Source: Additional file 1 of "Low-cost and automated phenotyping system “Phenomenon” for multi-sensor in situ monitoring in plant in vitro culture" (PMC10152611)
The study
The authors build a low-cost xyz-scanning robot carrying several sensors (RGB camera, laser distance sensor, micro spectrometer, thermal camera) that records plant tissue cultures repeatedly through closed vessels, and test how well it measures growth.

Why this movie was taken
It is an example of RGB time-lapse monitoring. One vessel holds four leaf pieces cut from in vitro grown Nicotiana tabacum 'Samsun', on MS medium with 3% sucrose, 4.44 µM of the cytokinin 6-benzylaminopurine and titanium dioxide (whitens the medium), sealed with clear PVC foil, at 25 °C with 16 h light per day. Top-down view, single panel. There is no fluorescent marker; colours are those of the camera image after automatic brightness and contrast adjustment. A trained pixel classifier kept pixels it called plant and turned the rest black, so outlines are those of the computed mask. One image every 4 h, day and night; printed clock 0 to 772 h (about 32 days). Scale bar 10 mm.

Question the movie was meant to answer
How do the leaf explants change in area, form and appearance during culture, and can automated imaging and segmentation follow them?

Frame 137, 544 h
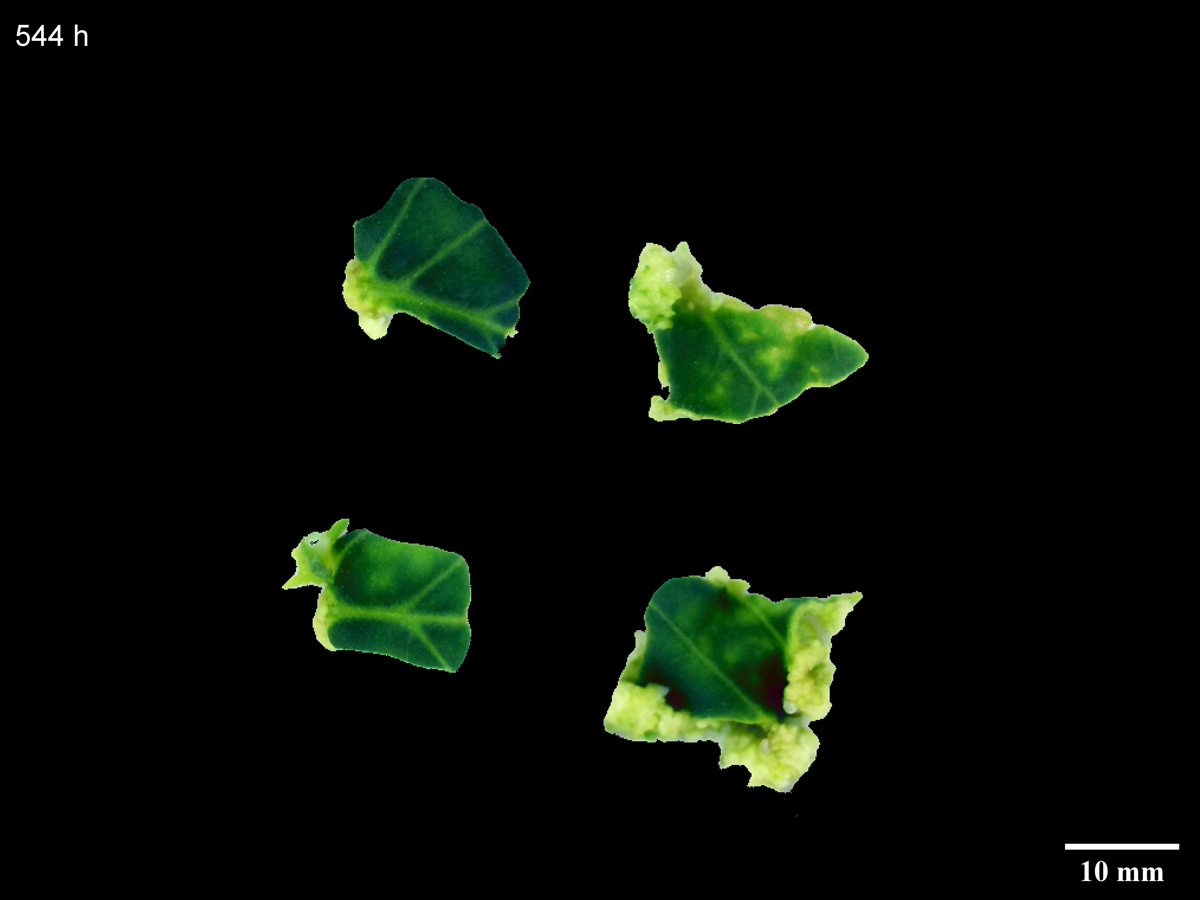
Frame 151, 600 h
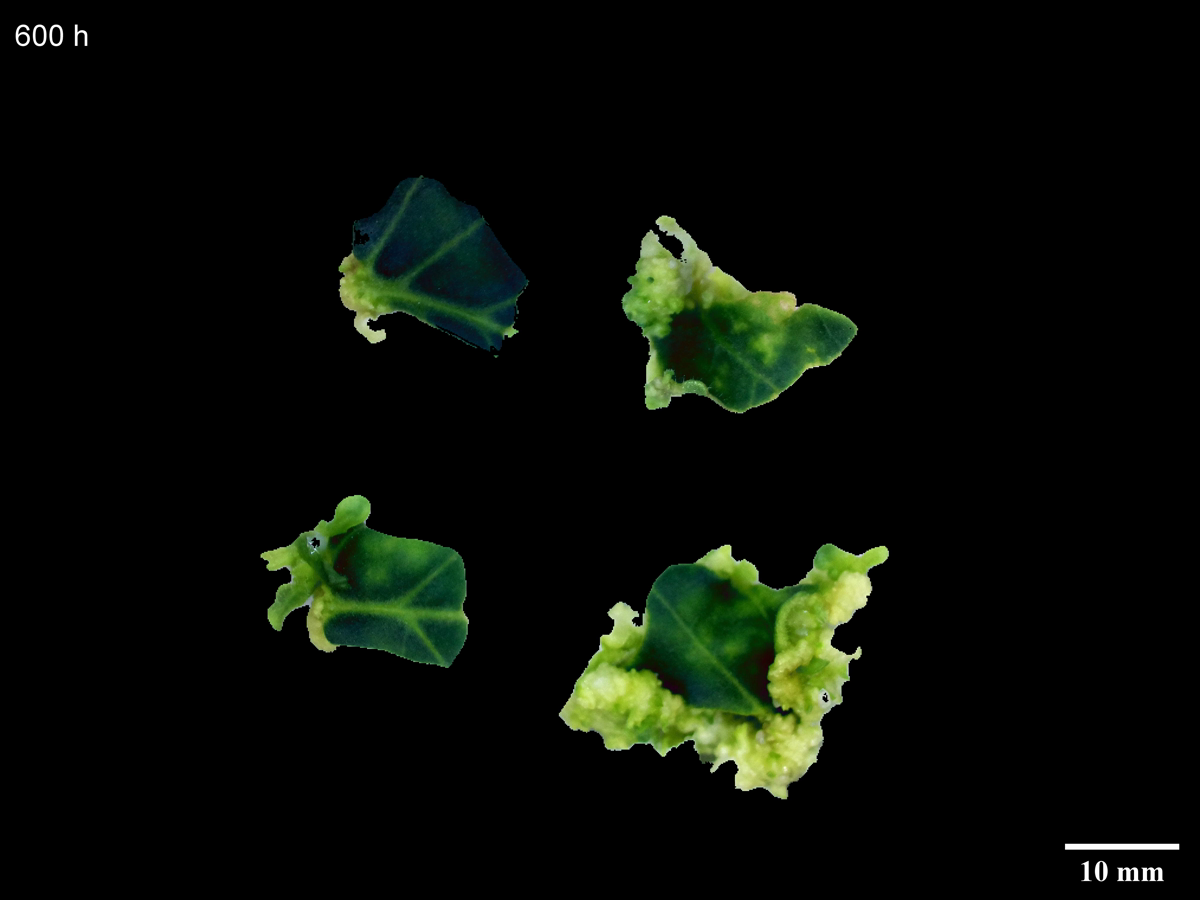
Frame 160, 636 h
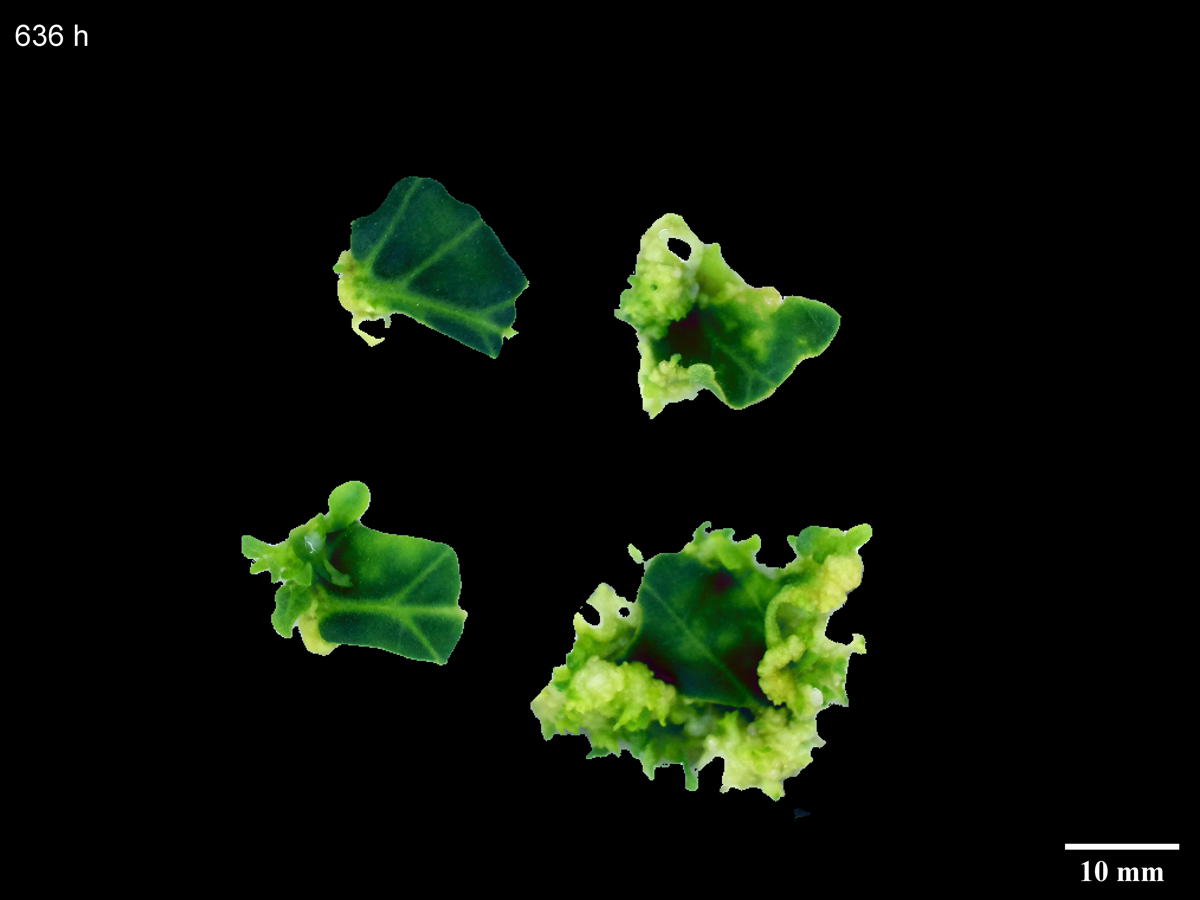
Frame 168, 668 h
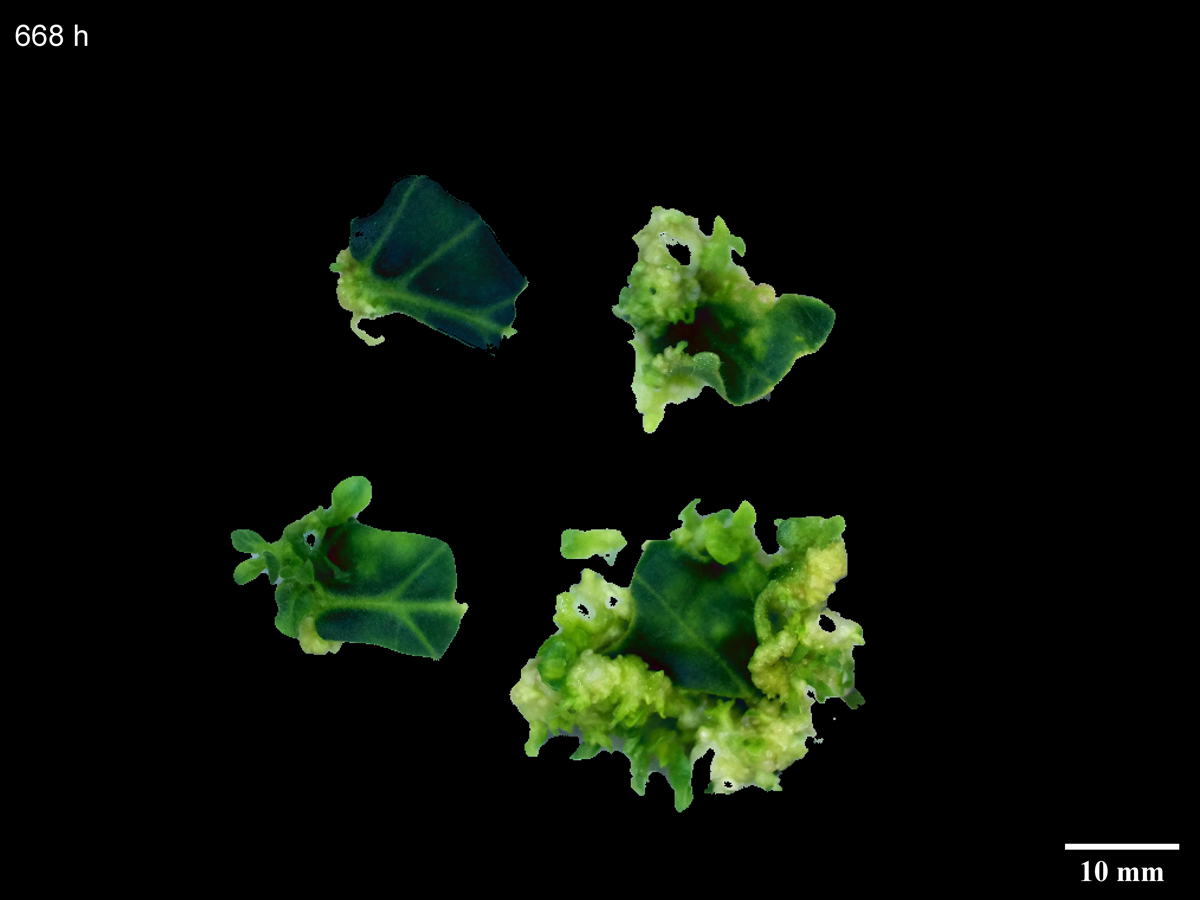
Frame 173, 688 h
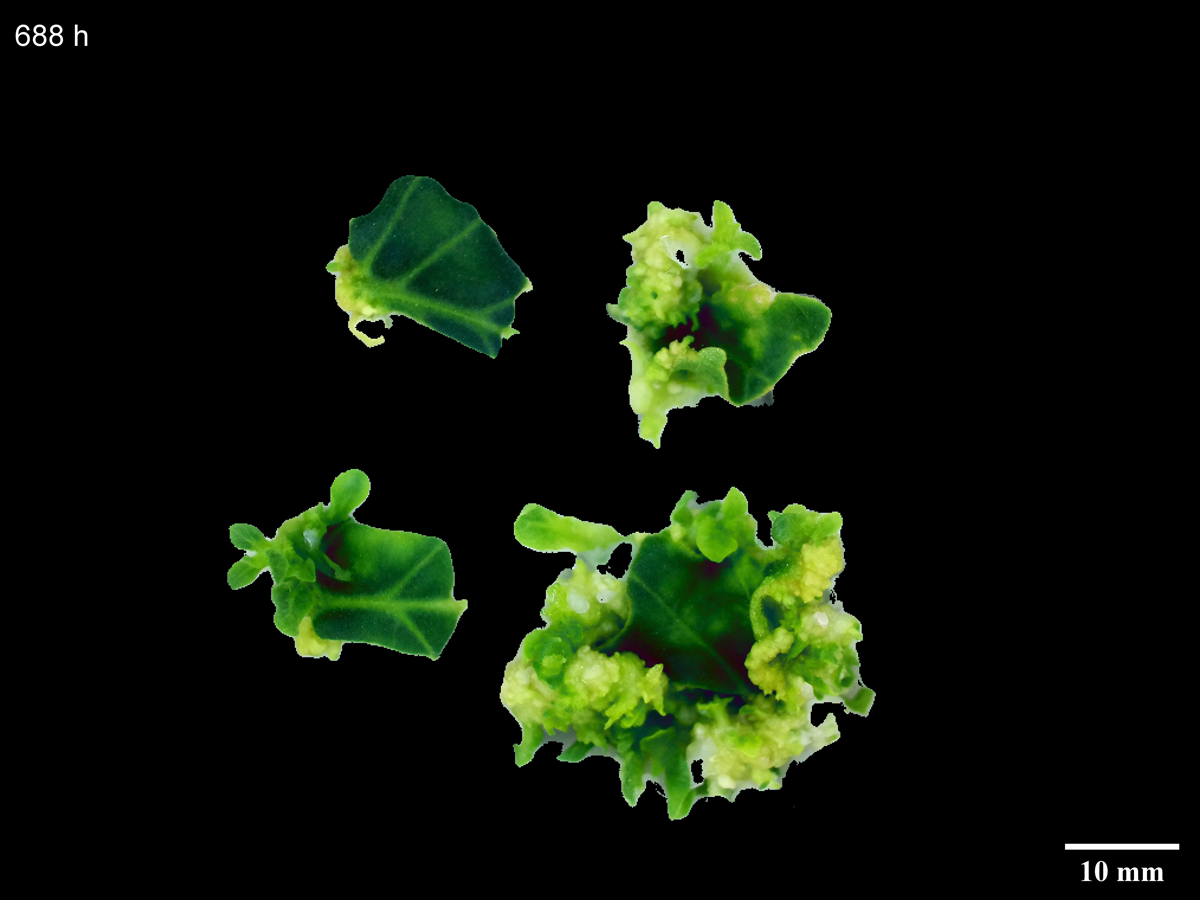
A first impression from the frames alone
The clearest leaves arise at late sites with little visible callus, while the earliest and largest callus masses stay lumpy longest. Seen in frames: on two explants the best-formed leaves (rounded blade on a narrow base) come from places that had little callus beforehand. The lower-left cluster starts as a pointed outgrowth at about 408-424 h and has a green tip by about 470-485 h. On the lower-right piece, the long leaf joins the old blade at the corner that was last to react, and the upper-margin lobes come from a late bump. The vein ends of the lower-right piece and the main vein end of the lower-left piece, which reacted earlier, remain mainly pale and nodular much longer. Established knowledge: a higher cytokinin-to-auxin ratio favours shoots, and more auxin favours callus. Inference: sites with less auxin, or reached later, may take a more direct route to shoots within the same explant. The single lower-left example thus becomes a possible rule across explants. The sample is small, and raised callus could hide shoots.

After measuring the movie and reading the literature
Late-starting edges often look leafier, not always
In one dish of four tobacco leaf pieces, the clearest first leaves came from late, small-callus sites on two pieces, from the oldest bulky callus on a third, and a fourth made no clear leaf, so there is a tendency but no rule and no known cause.

The tests that would decide the cause are absent: there are no sections, hormone reporters or inhibitor treatments, explant polarity is unrecorded, and there is one vessel. What follows is about visible timing on four tobacco leaf pieces.

The first reader saw the neatest leaves at late sites with little callus, and lumps persisting where callus came first. Taking the first clear leaf on each piece, 2 of 4 agree, 1 of 4 disagrees and 1 of 4 makes no clear leaf. On the lower-left piece an outgrowth from a margin without visible callus is green-tipped from about 468 h, whereas growths on the early midvein callus become green-tipped only at about 716-732 h. On the upper-right piece a late pale bump opens into a leaf at about 652-668 h while the older callus beside it stays nodular. On the lower-right piece the order reverses: a sharp green blade pushes out of the early right-hand callus at about 536-548 h and a rounded lobe stands at the early upper-right corner by 590 h, before the upper-margin lobes (608-616 h) and the long leaf (636 h). The upper-left piece shows only pegs and points.

On the lower-right piece I measured eight sectors. The two latest are the greenest at the end (0.86 and 0.76; rho with onset 0.60-0.74), but early lower sectors come close. When leaf colour arrives depends on the measure. Fixed pixel areas give rho -0.05 to 0.61 with callus onset, whereas the time to 45% green gives -0.14 to -0.71 in all 12 settings, favouring the first reader. I therefore withdraw my earlier statement that leaf time is independent of callus onset. Eight neighbouring sectors of one explant settle neither view.

The long leaf does not help: its base bridges to both the blade corner and an older pale lump.

Most likely, leaves form on both kinds of site, and large mounds look lumpy partly because leaves are a small share of them. That does not explain the two delays on the lower-left and upper-right pieces, so a real local difference stays open. Low auxin is one untested cause.

The paper shows the pattern in Fig. 6 and probably Fig. 13A without analysing it. The nearest paper opened shows auxin-dependent shoot suppression at one end of citrus stem segments. What remains new is a small timing record. Interest is low.

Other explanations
Real site difference, with late or low-auxin sites going more directly to shoots (first reader): for, 2 of 4 explants and all 12 settings at 45% green; against, lower-right E and NE leaves precede N and the long leaf, and early SW and S sectors become leafy. Some such local difference about 30%; low auxin as its cause cannot be rated from this movie.
Chance and local variation among few sites (vein size, wound, contact with medium): 4 explants, about a dozen sites chosen by eye; about 20%.
Visibility and mask: raised callus may hide leaves, haze and contrast change colours, and attachment of the long leaf is ambiguous. A contributor to any of the above, not sufficient alone, since leafy lower-left and nodular right-hand masses also show in raw Fig. 6.

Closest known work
PMC5727491 (opened, passages), nearest: citrus epicotyl segments on BAP; higher DR5 signal at the basal end through polar auxin transport suppresses shoots; IAA raises callus and lowers shoots; NPA or washing promotes basal shoots. Same: within-explant differences in shoots on a cytokinin medium, and the mechanism the first reader proposes. Differs: stems, tested with reporter and inhibitor, end bias rather than callus onset against leaf time.
PMC13562028 (opened, passages): petunia leaf explants on cytokinin medium regenerate in one step starting with callus at wounds; states the auxin/cytokinin rule. Same: solanaceous leaf, benzyladenine. Differs: RNA-seq; no site map in passages read.
PMC9574544 (not opened, opening seen): direct and indirect organogenesis in Haplophyllum. PMC7432687 (not opened, opening seen): tomato explants, plant position and regulators.
Left as new: only a dense timing record of sites on four tobacco pieces; the idea is not new.

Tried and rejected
My own first conclusion, that leaf time is independent of callus onset, rested on a fixed 300 px threshold; it weakened under fractional thresholds and rotated sectors and is withdrawn. The strong correlation of onset with lag (rho -0.88 to -0.97) is rejected because lag contains onset by subtraction. Some fraction readings are unsafe: early E or W values of 372 or 504 h at 0.15-0.30 are probably blade edge, as are NE green pixels and E-box counts before 500 h. At R/G<0.66 the long leaf is only partly caught (median 0.69 at frame 173). The long leaf as a bare-margin example is undecidable. Searches for tobacco site timing found none; they match titles and abstracts only, so older work may be missed.

